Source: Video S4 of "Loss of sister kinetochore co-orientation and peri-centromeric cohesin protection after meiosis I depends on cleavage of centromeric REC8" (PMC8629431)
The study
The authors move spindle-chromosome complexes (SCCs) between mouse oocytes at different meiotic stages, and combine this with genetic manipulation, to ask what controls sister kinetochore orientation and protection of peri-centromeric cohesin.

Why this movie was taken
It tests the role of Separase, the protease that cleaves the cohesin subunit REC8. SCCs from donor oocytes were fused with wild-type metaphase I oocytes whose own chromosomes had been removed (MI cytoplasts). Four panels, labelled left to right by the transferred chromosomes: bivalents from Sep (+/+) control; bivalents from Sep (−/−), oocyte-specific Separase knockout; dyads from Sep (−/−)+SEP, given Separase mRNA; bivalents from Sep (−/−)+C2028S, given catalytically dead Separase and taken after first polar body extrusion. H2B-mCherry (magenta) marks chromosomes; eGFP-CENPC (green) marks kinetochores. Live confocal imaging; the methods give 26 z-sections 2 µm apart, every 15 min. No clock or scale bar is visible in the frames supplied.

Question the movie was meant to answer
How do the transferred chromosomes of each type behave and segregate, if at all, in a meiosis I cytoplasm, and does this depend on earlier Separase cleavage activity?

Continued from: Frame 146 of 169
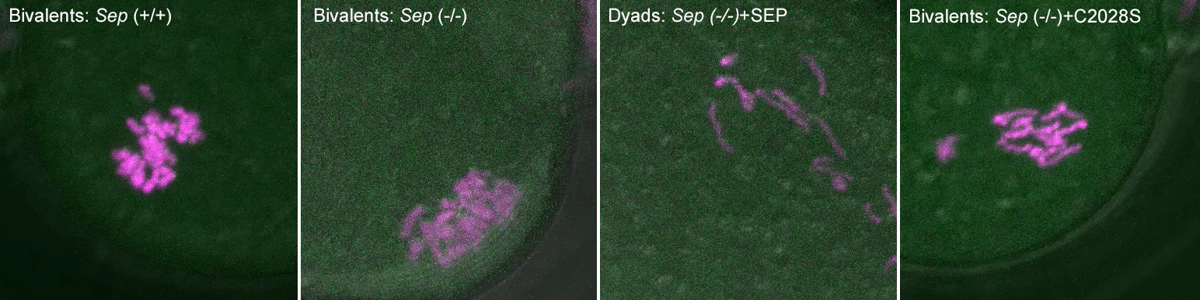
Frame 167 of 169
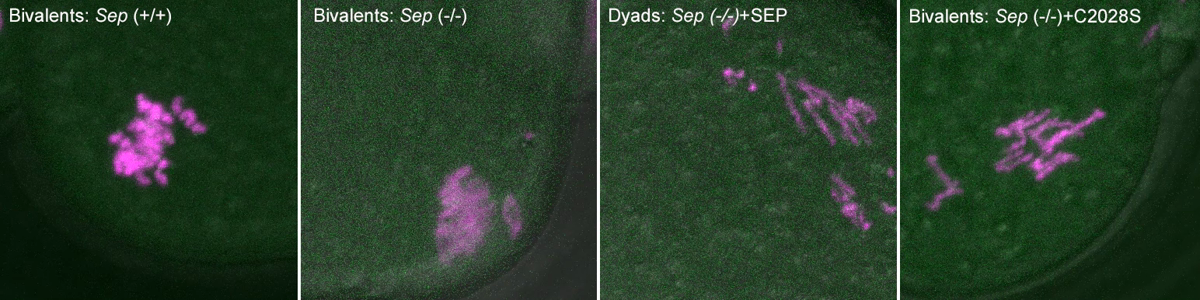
All four oocytes still hold condensed, undivided chromosomes, as expected of metaphase II arrest, and differ mainly in how well those chromosomes align. Control dyads regather into an oblique, plate-like band, taking in their outlying body while a few others sit at its edges. The knockout plate narrows and turns, probably towards edge-on; a small group now lies apart beside the cortex, either lost from the plate or exposed by the turn.

The C2028S outlier opens into a clear fork and keeps it for the last three imaging steps, the strongest sign yet of joined sisters. Its apex faces the other chromosomes, but CENPC is too faint there to show that the join is the centromere. Its neighbours stay stretched without a plate.

The Separase-rescued rods draw into a parallel fan plus a smaller group, their tightest gathering for some time, but a gap and stragglers persist, as single sisters would show.

Together, uncleaved bivalents probably yielded dyads even after a donor's polar body extrusion with dead Separase, whereas Separase-exposed dyads probably split into sisters. Earlier cleavage activity therefore appears decisive, not merely passage through meiosis I.

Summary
In meiosis I, Separase cuts arm REC8 to release homologs, while co-oriented sisters keep protected peri-centromeric REC8. Here wild-type cytoplasts probably supplied that enzyme to all four transferred sets. Times are frame numbers; each image is held for five frames, so there are 34 time points, about 8 h if each is one 15 min step. Before anaphase the chromosomes aligned or were stretched, and many control bivalents carried CENPC foci at both ends. Knockout and C2028S bivalents divided at about frames 31–36, Separase-rescued dyads by 41 and control bivalents by 51 (roughly 1.5, 2 and 2.5 h on that assumption). Knockout chromatin lagged across the furrow at 36–46, whereas control homologs parted without a visible bridge. From about 56–76 the oocyte sets loosened, still condensed, probably as meiosis II spindles formed. The control oocyte set resolved into about 19 compact bodies (101) and ended in a plate-like band (167). Knockout chromosomes gathered into a plate by 122, which largely held. C2028S chromosomes showed forks and loops but no stable plate. Separase-rescued chromosomes became rods about two-thirds as wide as the original dyads, mostly dispersed. No second division was seen, consistent with metaphase II arrest.

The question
The movie answers it partly. All four sets segregated in a meiosis I cytoplasm. Bivalents without earlier Separase cleavage, knockout or C2028S, divided (31–46) into chromosomes that behaved like dyads, as control products did (51, 101). Dyads already exposed to active Separase split instead (41–46), probably into single sisters, which then scattered as thin rods (66–122). Leftover injected Separase is an unlikely sole cause: in the companion Video S1, dyads moved from unmanipulated meiosis II oocytes into meiosis I oocytes also split and left thin rods off the plate. Because C2028S bivalents came from donors that had extruded a polar body, passage through meiosis I without cleavage does not appear sufficient to end co-orientation and protection. This agrees with other work, in which Separase-null oocytes first given active Separase in metaphase II separated their chromosomes only into dyads (PMC12436617). The main gaps are that sister kinetochores and REC8 are not resolved, some rescued chromosomes stay ambiguous, and each condition is one cell.

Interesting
1. Knockout chromatin lagged at the furrow (36–46) and a C2028S strand bridged its groups (36), unlike control. A fused wild-type spindle in Video S1 also trailed chromatin, so lack of donor Separase may not be the cause. Prior stretching, entanglement or slow REC8 cleavage are possible; in juvenile mouse oocytes, reducing cohesin suppressed anaphase I lagging (preprint, PMC13192740). The difference is clear here, the cause uncertain. Test by imaging a REC8 cleavage sensor and staining bridges for REC8 and topoisomerase II.

2. C2028S chromosomes stayed long and slender although they probably kept both sisters, while control ones were compact (66, 101, 167). Losing a sister can explain thin rescued rods but not this. Long stretching by the donor spindle or weaker compaction after a donor meiosis I are candidates. The shape difference is fairly sure, the cause is not. Measure chromosome length after brief nocodazole treatment, and compare condensin loading.

3. The C2028S outlier formed a fork away from its neighbours early (86) and held one at the end (156–167), its apex facing them. It could be a dyad with both sisters attached to one pole, suggesting persistent co-orientation or faulty error correction, or one still trying to congress. I am moderately confident it is a dyad, but not of its attachment. Test by labelling microtubules and kinetochores, then scoring cold-stable fibres and Aurora B/C activity.

